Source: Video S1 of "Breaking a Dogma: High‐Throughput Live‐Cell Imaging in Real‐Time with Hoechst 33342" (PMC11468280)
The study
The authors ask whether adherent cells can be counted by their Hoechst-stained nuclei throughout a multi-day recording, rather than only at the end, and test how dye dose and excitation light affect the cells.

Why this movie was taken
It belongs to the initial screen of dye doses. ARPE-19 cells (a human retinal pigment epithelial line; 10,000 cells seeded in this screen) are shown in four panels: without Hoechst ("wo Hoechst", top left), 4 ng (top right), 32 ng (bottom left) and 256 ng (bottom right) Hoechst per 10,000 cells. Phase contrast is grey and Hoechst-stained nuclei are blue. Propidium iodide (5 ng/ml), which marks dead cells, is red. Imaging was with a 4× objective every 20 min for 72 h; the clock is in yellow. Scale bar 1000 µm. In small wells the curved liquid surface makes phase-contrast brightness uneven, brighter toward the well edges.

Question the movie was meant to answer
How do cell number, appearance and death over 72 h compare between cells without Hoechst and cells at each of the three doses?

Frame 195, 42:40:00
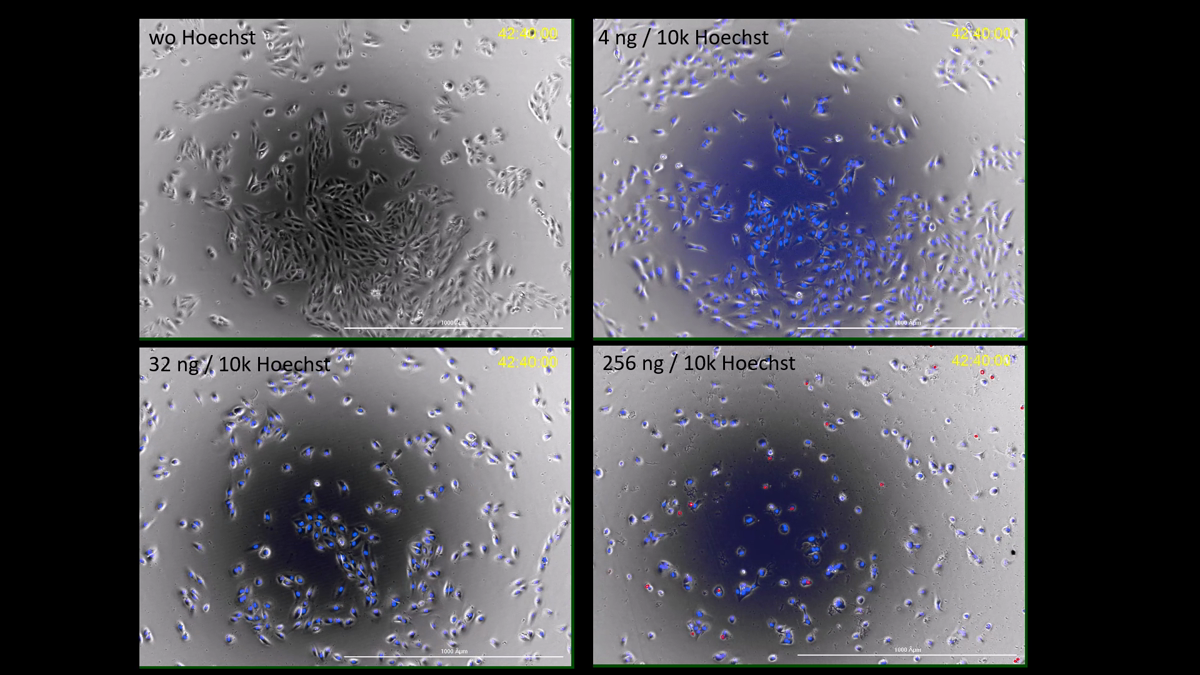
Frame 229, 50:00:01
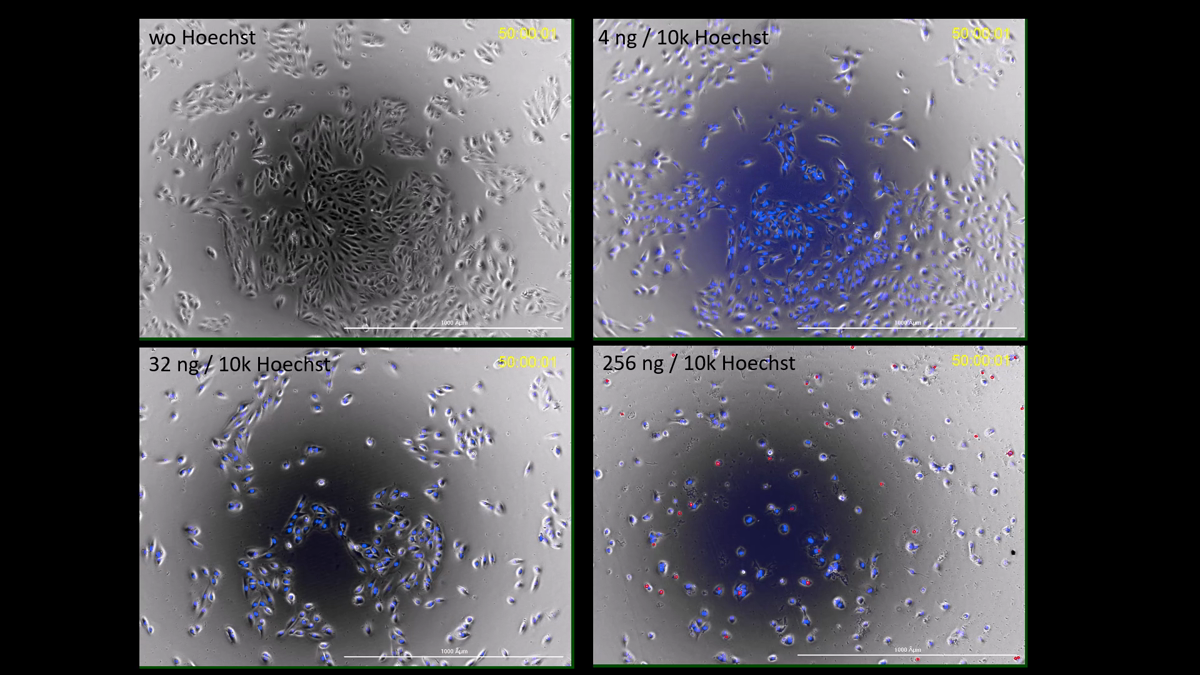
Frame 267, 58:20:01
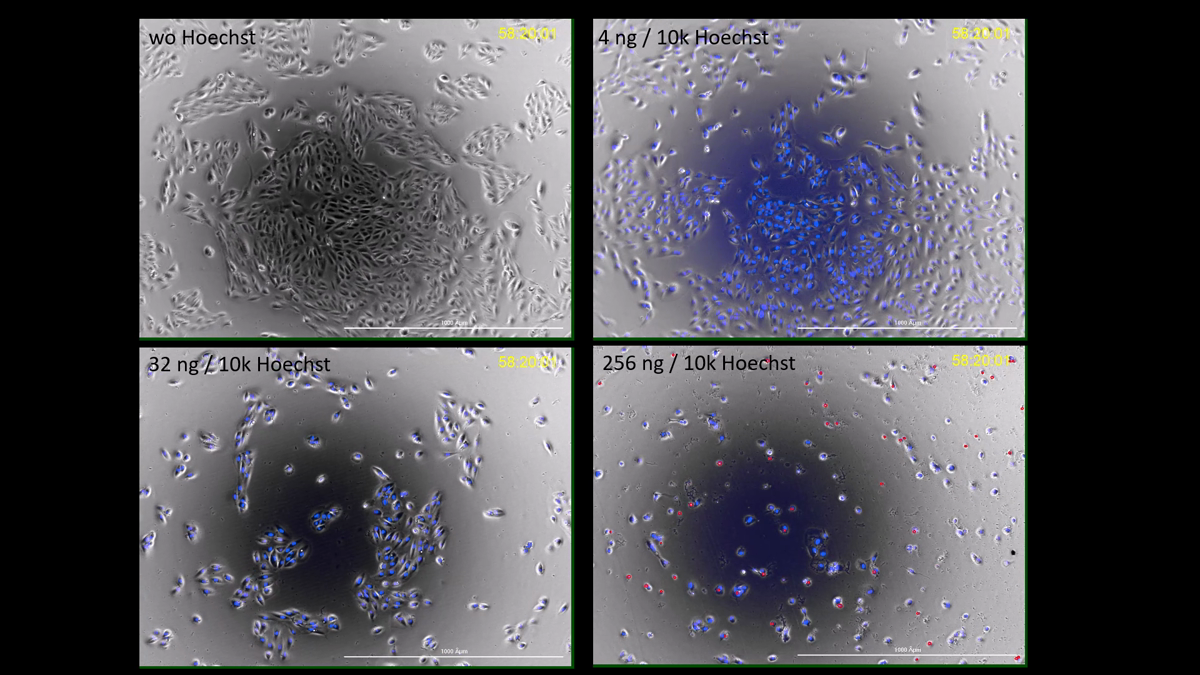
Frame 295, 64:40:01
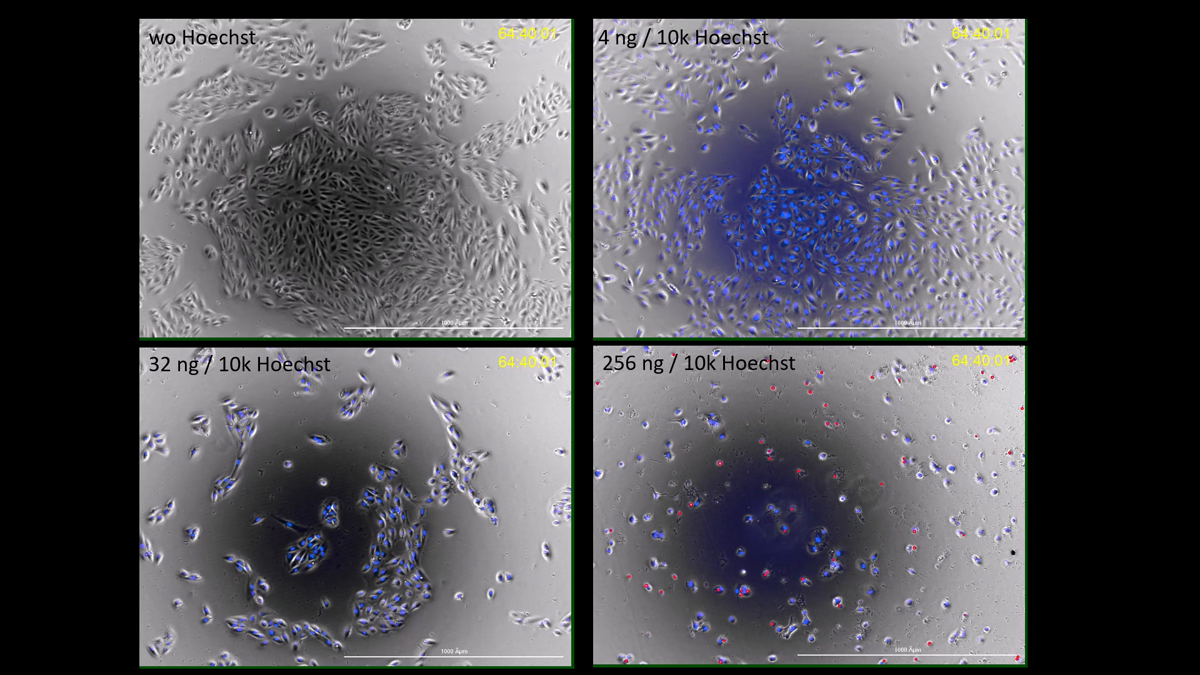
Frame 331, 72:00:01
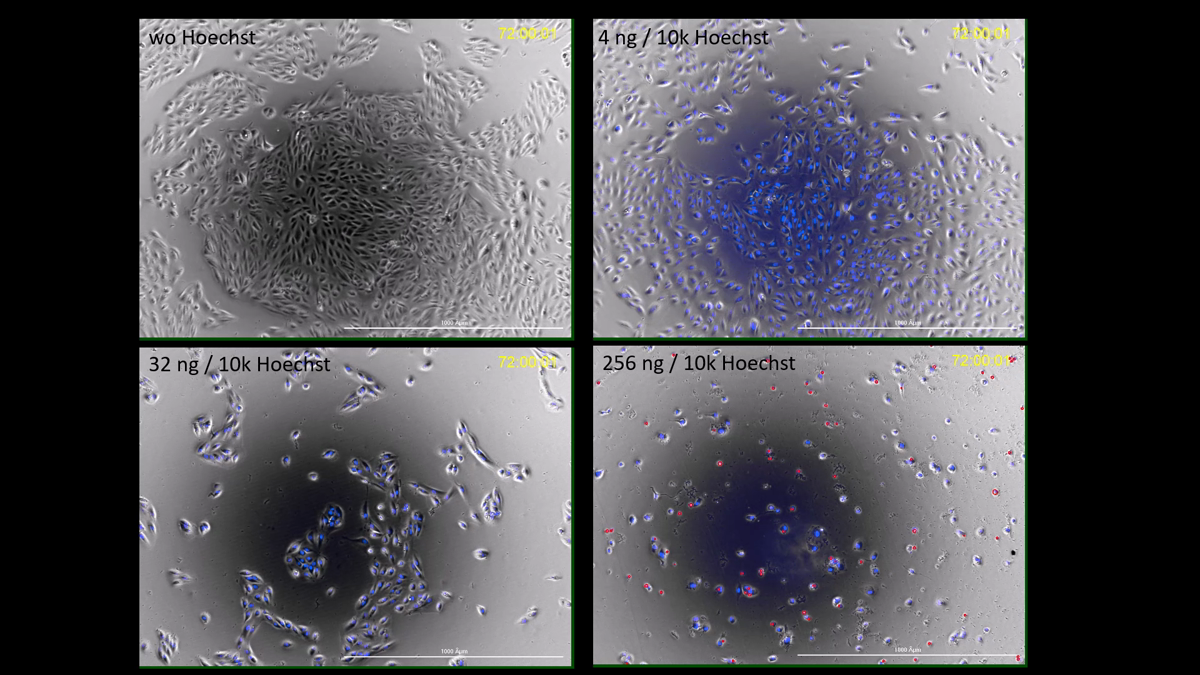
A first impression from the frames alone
A non-growing but motile population opens a bare centre and retracts into smooth islands and chains, like tissue dewetting. Seen: the central cluster (33 h) becomes a band, then an arch around a bare centre (about 47-50 h). The arch thins to a bridge and parts on both sides (about 54-55 h), and its cells round up into smooth-edged islands. Upper groups narrow into streams, while nuclei stay near 245-260. Inference: cohesion and actomyosin tension exceed adhesion to the plastic once no new cells fill the gaps. A dose that stops growth would then change the mechanical state of the layer as well as its number. The notes describe the steps, but the background does not explain why arrested cells retract instead of staying dispersed.

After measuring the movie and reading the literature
Growth-stopped cells keep moving and gather into islands
In one filmed well, at a DNA-dye dose that nearly stops division without visible killing, retinal pigment cells kept moving and gathered into drifting islands and strands that left bare patches instead of forming a sheet.

First, what is missing. There is one well per dose, no undyed arrested control, and no measurement of force or adhesion. The cause of what follows is untested.

In the single 32 ng well, cells nearly stop multiplying but keep moving. Nuclei rise from 237 at 4 h to 293 at 40 h, then drift to about 258 at 68 h, while the 4 ng well triples. The 32 ng cells go from a near-random scatter to tight groups: pair density within 30 px climbs from 1.00 to 1.91 times uniform. The 256 ng cells, which barely move, stay near 1.0.

The first reader's sequence is correct. A loose cluster becomes a band, an arch and a bridge that parts by frame 248, leaving two islands that round up. The bare centre is real: a site with 24 nuclei nearby at 35 h has 7 at 59 h. It is not permanent. By 68-71 h islands have drifted into that site and rejoined through a neck.

The dewetting reading is not shown. Dewetting starts from a spread layer, and at 33 h the centre was a gappy cluster. Whole-field area per nucleus does not fall. Much of the change is traffic: 38-45% of covered ground is vacated every 8 h, with similar gain until about 60 h. Several measurements do favour a contractile part: covered area falls 12%, loss exceeds gain late, outlines become more compact at nearly equal cover, and area per nucleus within groups dips before returning.

The undyed well narrows the claim. At similar cover, around 24-32 h, it also holds smooth cohesive islands, so cohesion is ordinary for these cells. Undyed islands then grow in place and fuse, whereas 32 ng islands wander, break and coarsen. The dividing 4 ng well also vacates 29-34% of its ground, so turnover is not special to arrest.

Speed is a tentative lead. At matched local density after 36 h, 32 ng nuclei move farther than 4 ng nuclei in 6 of 8 bins, for example 7.3 against 4.5 px per 2 h. In the two sparse-cell bins the intervals overlap, so group drift may explain it. Death is unlikely: I found no PI objects at 32 ng, and the paper's PI curve is flat.

The source plots growth and death and prints the 72 h image; the text I read does not discuss the rearrangement. Proliferation-independent coalescence is known in 3D cancer cultures, and a Hoechst-type dye arrests RPE1 cells. What remains new is the setting, in one well. Replicate 32 ng wells beside undyed arrested wells at equal density, tracked with and without blebbistatin, would decide it.

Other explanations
1. Active dewetting, tension exceeding adhesion (reader's view), about 25% as main driver. For: rounded edges, bridge thinning and parting, 12% area loss, late loss exceeding gain, fall of area per nucleus in groups to 64 h, and perimeter/area dropping from 0.171 to about 0.12 at nearly constant cover. Against: no continuous layer to start with, whole-field area per nucleus does not fall, void re-occupied. No force data; the two readings may both act.
2. Ordinary low-density ARPE-19 cohesion not hidden by growth. For: undyed cells at cover 0.35-0.39 (24-32 h) form similar smooth islands, perimeter/area 0.167-0.177 vs 0.160-0.171 in 32 ng at 32-40 h. This partly meets the reader's own refutation test. Against as a full account: late 32 ng at similar cover is more compact (0.116-0.141), and undyed islands vacate 16-19% per 8 h vs 41-45%. Note that the freely dividing 4-ng well also vacates 29-34%, so turnover is not unique to arrest. It is an ingredient, not excluded.
3. Death or detachment. For: late counts fall, rounded bright cells appear in the right band at 70-72 h. Against: no PI objects in 32 ng by a threshold that found 38 in 256 ng; published PI curves flat. Unstained detached cells are not excluded.
4. Shading, drift or repeated-frame artefact. Against: duplicates removed; 256-ng nuclei shift 0-1 px per 2 h.
5. Seeding difference or chance in one well. Cannot be excluded: 4 ng started clustered (1.43), 32 ng did not (1.00).

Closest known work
Nearest opened: PMC10483614 (passages read): cancer cell clusters move, coalesce and round up independently of proliferation, tested with mitomycin C; the abstract reports myosin II is needed. Same: proliferation-independent coalescence. Differs: 3D gels, cancer lines, no Hoechst. Left as new: the setting only, sublethally dyed ARPE-19 on plastic, with moving voids.
PMC11468280 (source, opened): same movie, growth arrest plotted, 72 h image printed, rearrangement not discussed in the text read.
PMC5962532 (passages read): SiR-Hoechst causes DNA damage responses and G2 arrest in RPE1; states Hoechst 33342 damages DNA. No migration or clustering in the passages returned.
PMC6761181 (passages read): transient mitomycin C alters corneal epithelial migration and slows fibroblasts; direction for the epithelial cells not established by me.
Abstract only: PMC6131553 (keratinocyte collective migration in a G1/G0 environment), PMC11908352 (active wetting). My searches retrieved no active-dewetting paper on epithelial monolayers; that such work exists is background knowledge.

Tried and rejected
A first area mask swallowed background and was replaced by one normalised to local brightness. The largest-empty-circle statistic was dominated by a pre-existing upper-right gap (about 42 px already at 4-24 h), so it gives no support to a new void; the fixed-site count does. That site was chosen after seeing the void. Phase block-matching suggested faster 32-ng cells from 6-14 h, but match quality was low and nuclear tracking did not agree: at 4-12 h, 3-6 neighbours, 32 ng was slower (1.4 vs 2.2 px), and at 12-28 h intervals overlapped; the early claim is dropped. At 28-36 h, 32 ng was faster in 2 of 3 bins and not in the sparse bin (4.5 vs 5.0). Faster motion is seen for grouped cells, so collective drift rather than individual speed may be the cause. The undyed well could not be tracked by nuclei.

